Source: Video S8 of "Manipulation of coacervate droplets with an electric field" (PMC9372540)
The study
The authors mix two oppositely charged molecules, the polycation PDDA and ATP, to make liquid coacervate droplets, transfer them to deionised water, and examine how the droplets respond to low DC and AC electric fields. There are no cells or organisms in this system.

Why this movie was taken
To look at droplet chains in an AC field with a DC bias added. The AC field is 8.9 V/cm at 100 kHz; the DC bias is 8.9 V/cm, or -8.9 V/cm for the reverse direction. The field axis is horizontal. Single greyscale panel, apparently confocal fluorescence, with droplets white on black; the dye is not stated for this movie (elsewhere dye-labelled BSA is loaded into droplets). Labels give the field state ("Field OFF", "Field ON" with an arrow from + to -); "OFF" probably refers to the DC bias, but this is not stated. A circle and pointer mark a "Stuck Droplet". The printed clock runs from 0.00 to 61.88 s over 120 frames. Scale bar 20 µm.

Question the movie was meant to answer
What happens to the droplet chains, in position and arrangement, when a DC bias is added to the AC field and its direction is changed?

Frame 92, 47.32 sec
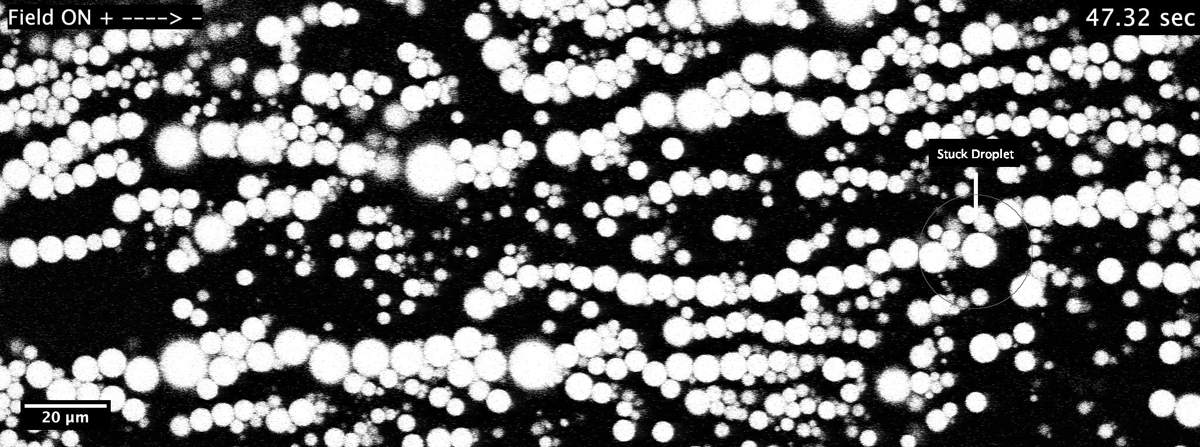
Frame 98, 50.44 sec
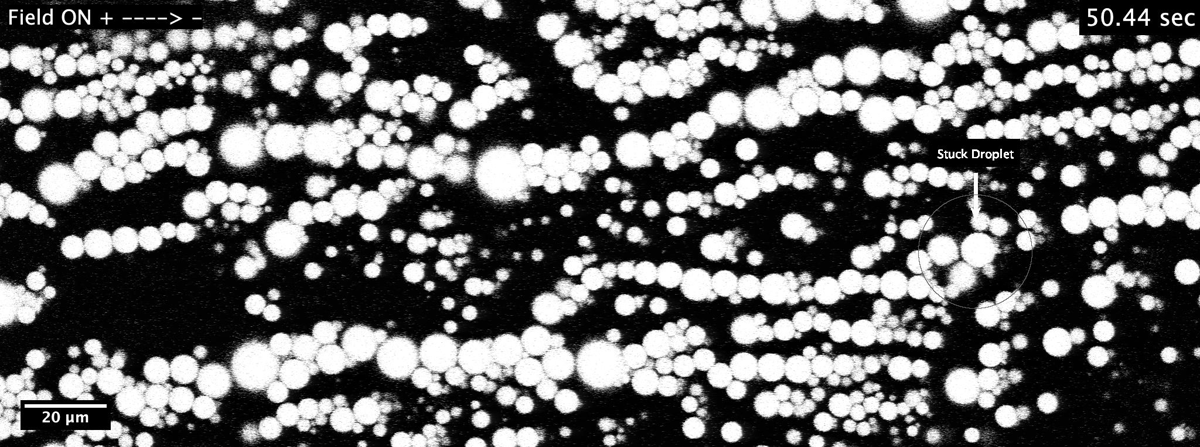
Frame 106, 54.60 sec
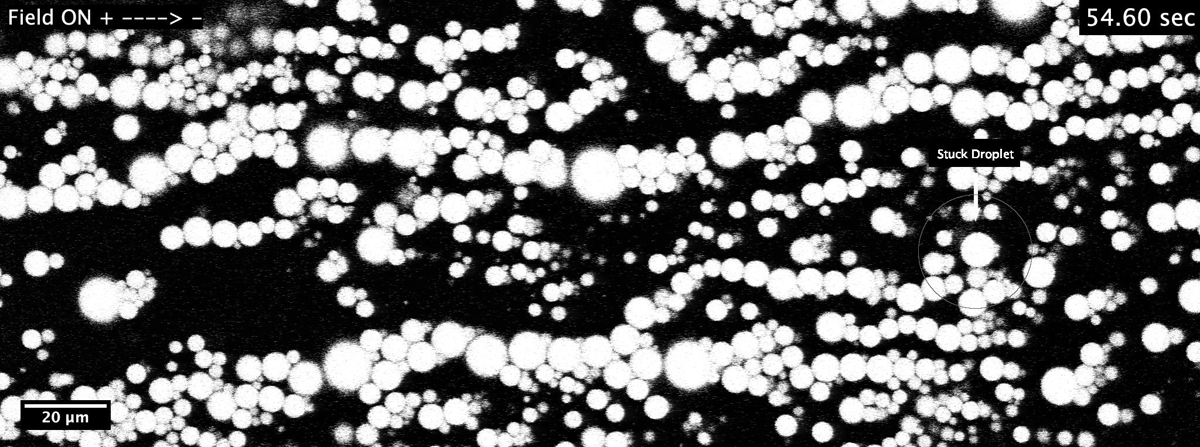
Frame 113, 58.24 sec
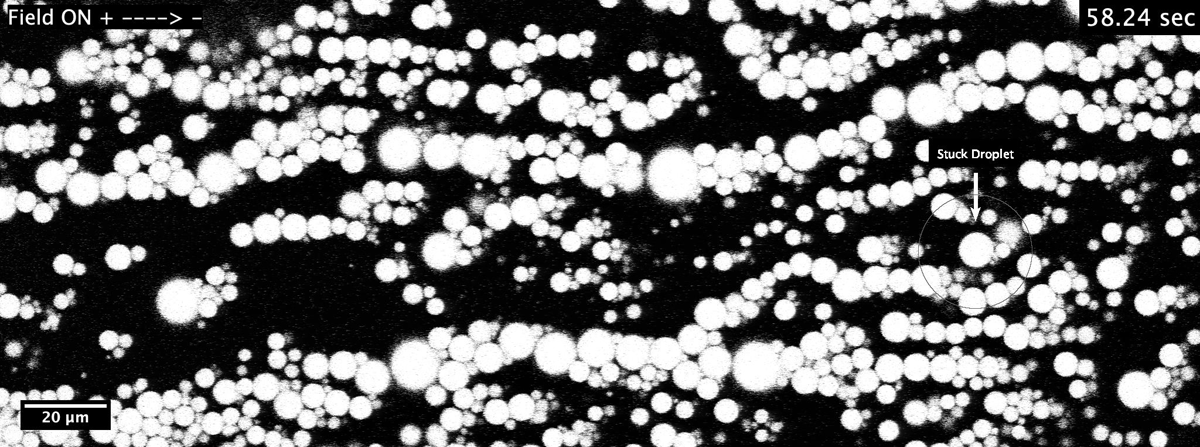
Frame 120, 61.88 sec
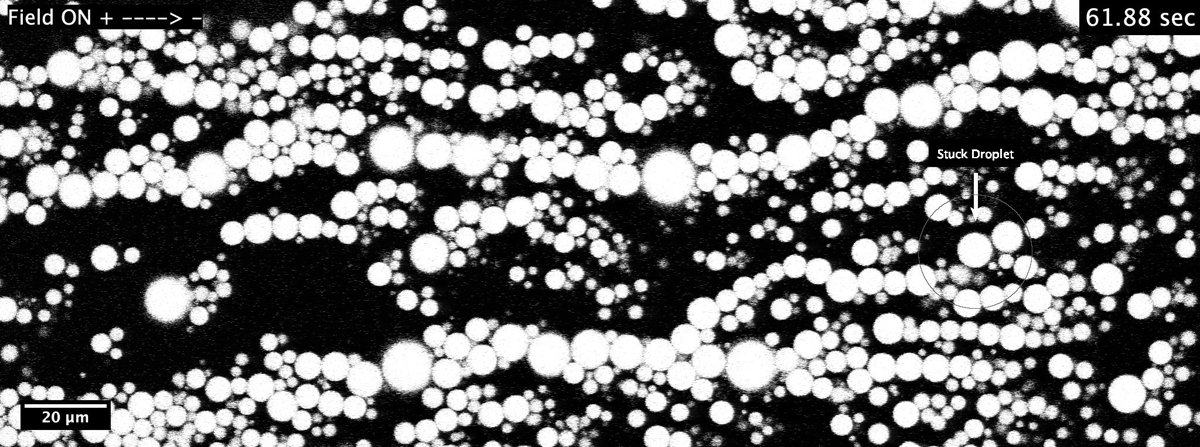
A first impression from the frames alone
Droplets recoil toward the positive electrode after the drift stops, and larger ones recoil farther. Frames: the drift collapses within about a second, then droplets creep backward and slow, with the largest retreating farthest, although the label still says ON. Inertia is negligible at this scale. Inference: a decaying reverse field from charge stored at the electrodes, relaxing ion gradients or a returning chamber flow could drive the creep. The size dependence favours electrophoresis over uniform flow, unless sizes lie at different depths. The bias cut itself is inferred, not labelled.

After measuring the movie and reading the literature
Droplets creep backward after the push stops
When the steady voltage that drags the droplet chains to the right appears to be cut, the droplets stop within about a second and then creep back left by about 1.5 micrometres in three seconds, in the single stop recorded; a stored opposing electrical or ionic imbalance is the likeliest cause but was not tested.

Charged coacervate droplets, chained by an AC field, were dragged left and then right by an added DC bias. The first reader said that after the final rightward drift stops, droplets creep back toward the positive electrode, larger ones farther. Both parts are in the pixels, for one stop event; the second is weak.

Two warnings come first. The tests that would settle the cause (electrode current, neutral tracers, repeats) cannot be run on these files. And the only other opened movie with an OFF period after a slow field, Video S13, shows no recoil (0 of 1): its droplet keeps creeping forward for 0.9 s.

Seen: drift is about 11 px/frame (5 µm/s) until frame 112, near zero by 114, then backward in 6 of 6 steps, from -1.4 to -0.8 px/frame. Over 3.1 s, 437 tracked droplets moved back 6.4 px on average, 1.5 µm. A droplet stuck to the glass moved about 1 px and ended at its pre-bias position, so the stage did not move. With bias off at the start, 549 droplets crept the other way. Inertia cannot act at this scale.

Median recoil rises from 5.8 px in the smallest class to 7.7 px in the largest. The slope survives correction for position, but scatter is wide, neighbours are coupled, and depth is unknown. It does not decide between electrophoresis and flow.

Inferred: after one switch-on the speed excess of 3.2 px/frame decays in 3.4 s; after one reversal an excess of 6.2 decays in 5.2 s. Such doubling is what a stored opposing field would give, and its remainder would push droplets back when the bias goes. I favour electrode or ionic polarisation at about 50%. Against it: recoil is half the predicted size; the two decay times differ; size dependence is 10% in recoil but 0.3-1.4% in drive; the stuck droplet shows no measurable backward push beyond its rest position. Returning chamber flow (30%) and a small reversed bias (13%) remain open. An apparent repeat at frames 56-60 is ambiguous, since the bias seems to be reversed in stages.

The bias cut itself is inferred; the label stays ON, and whether AC continues is unknown.

The passages and figures I examined in the paper, Figs 3 and 4 and the SI text, do not mention recoil or decaying drift. The nearest paper opened, PMC9494749, is theory on gradients that invert a field; searches found no coacervate recoil. This looks like a real but ordinary electrokinetic after-effect, seen once.

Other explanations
1. Returning chamber flow (electro-osmotic or pressure backflow in the covered well), about 30%. For: nearly everything moves back together, the size effect is weak, and faster large droplets could simply sit at another depth. Against: no residual backward flow in S13. No tracers, so not excluded.
2. Bias set to a small reversed value or amplifier offset, not cut, about 13%. For: the label is not a record of the voltage, and the earlier reversal was staged. Against: recoil slows, though six points barely show it.
3. Elastic relaxation of chains or contacts, about 5%. Against: some droplets outside long chains recoil most (two examples).
4. Stage drift, about 1%: stuck droplet moves about 1 px.
5. Inertia: excluded by established low-Reynolds-number physics.
6. For the size trend alone: noisier tracks of small droplets and pulling by neighbours. The bias-off control shows no slope (0.05±0.10) but its mean motion is only 1.4 px, so a 10% effect could not have been seen there.

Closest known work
Nearest opened: PMC9494749 (keyword passages): theory that salt gradients made by drifting, ion-exchanging colloids can cancel or invert the bulk field. Same: an opposing field from gradients. Differs: theory, no switch-off recoil in passages read.
PMC9372540 (source, opened): same droplets; size-dependent DC drift, positive charge; no recoil or velocity decay.
PMC4756681 (opened, keyword passages): polylysine/DNA coacervates in DC fields, vacuoles stop when the field is cut; no recoil in passages read.
PMC4543935 (opened, one passage): electrochemical pH zones and particle patterning; no recoil.
PMC12943214 (abstract only, not opened): Faradaic reactions alter pH, conductivity and particle behaviour.
Left as new: only one example of a backward creep in coacervate chains. Residual fields from polarised electrodes and ion gradients are established general knowledge, not shown by a paper opened here.

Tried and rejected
Stage drift. Repeat at frames 56-60: motion turns right about when the label changes, but in stages, so recoil cannot be separated from reversed bias. Size slope there is 6.4%. First stuck-droplet fit had a wrong centre, redone in a check. Field-wide correlation in S13 was contaminated by internal tracers, replaced by circle fitting. My first draft said the S13 droplet halved its speed at OFF; the fitted positions show it had slowed before, so that is withdrawn. Script failures: checks.

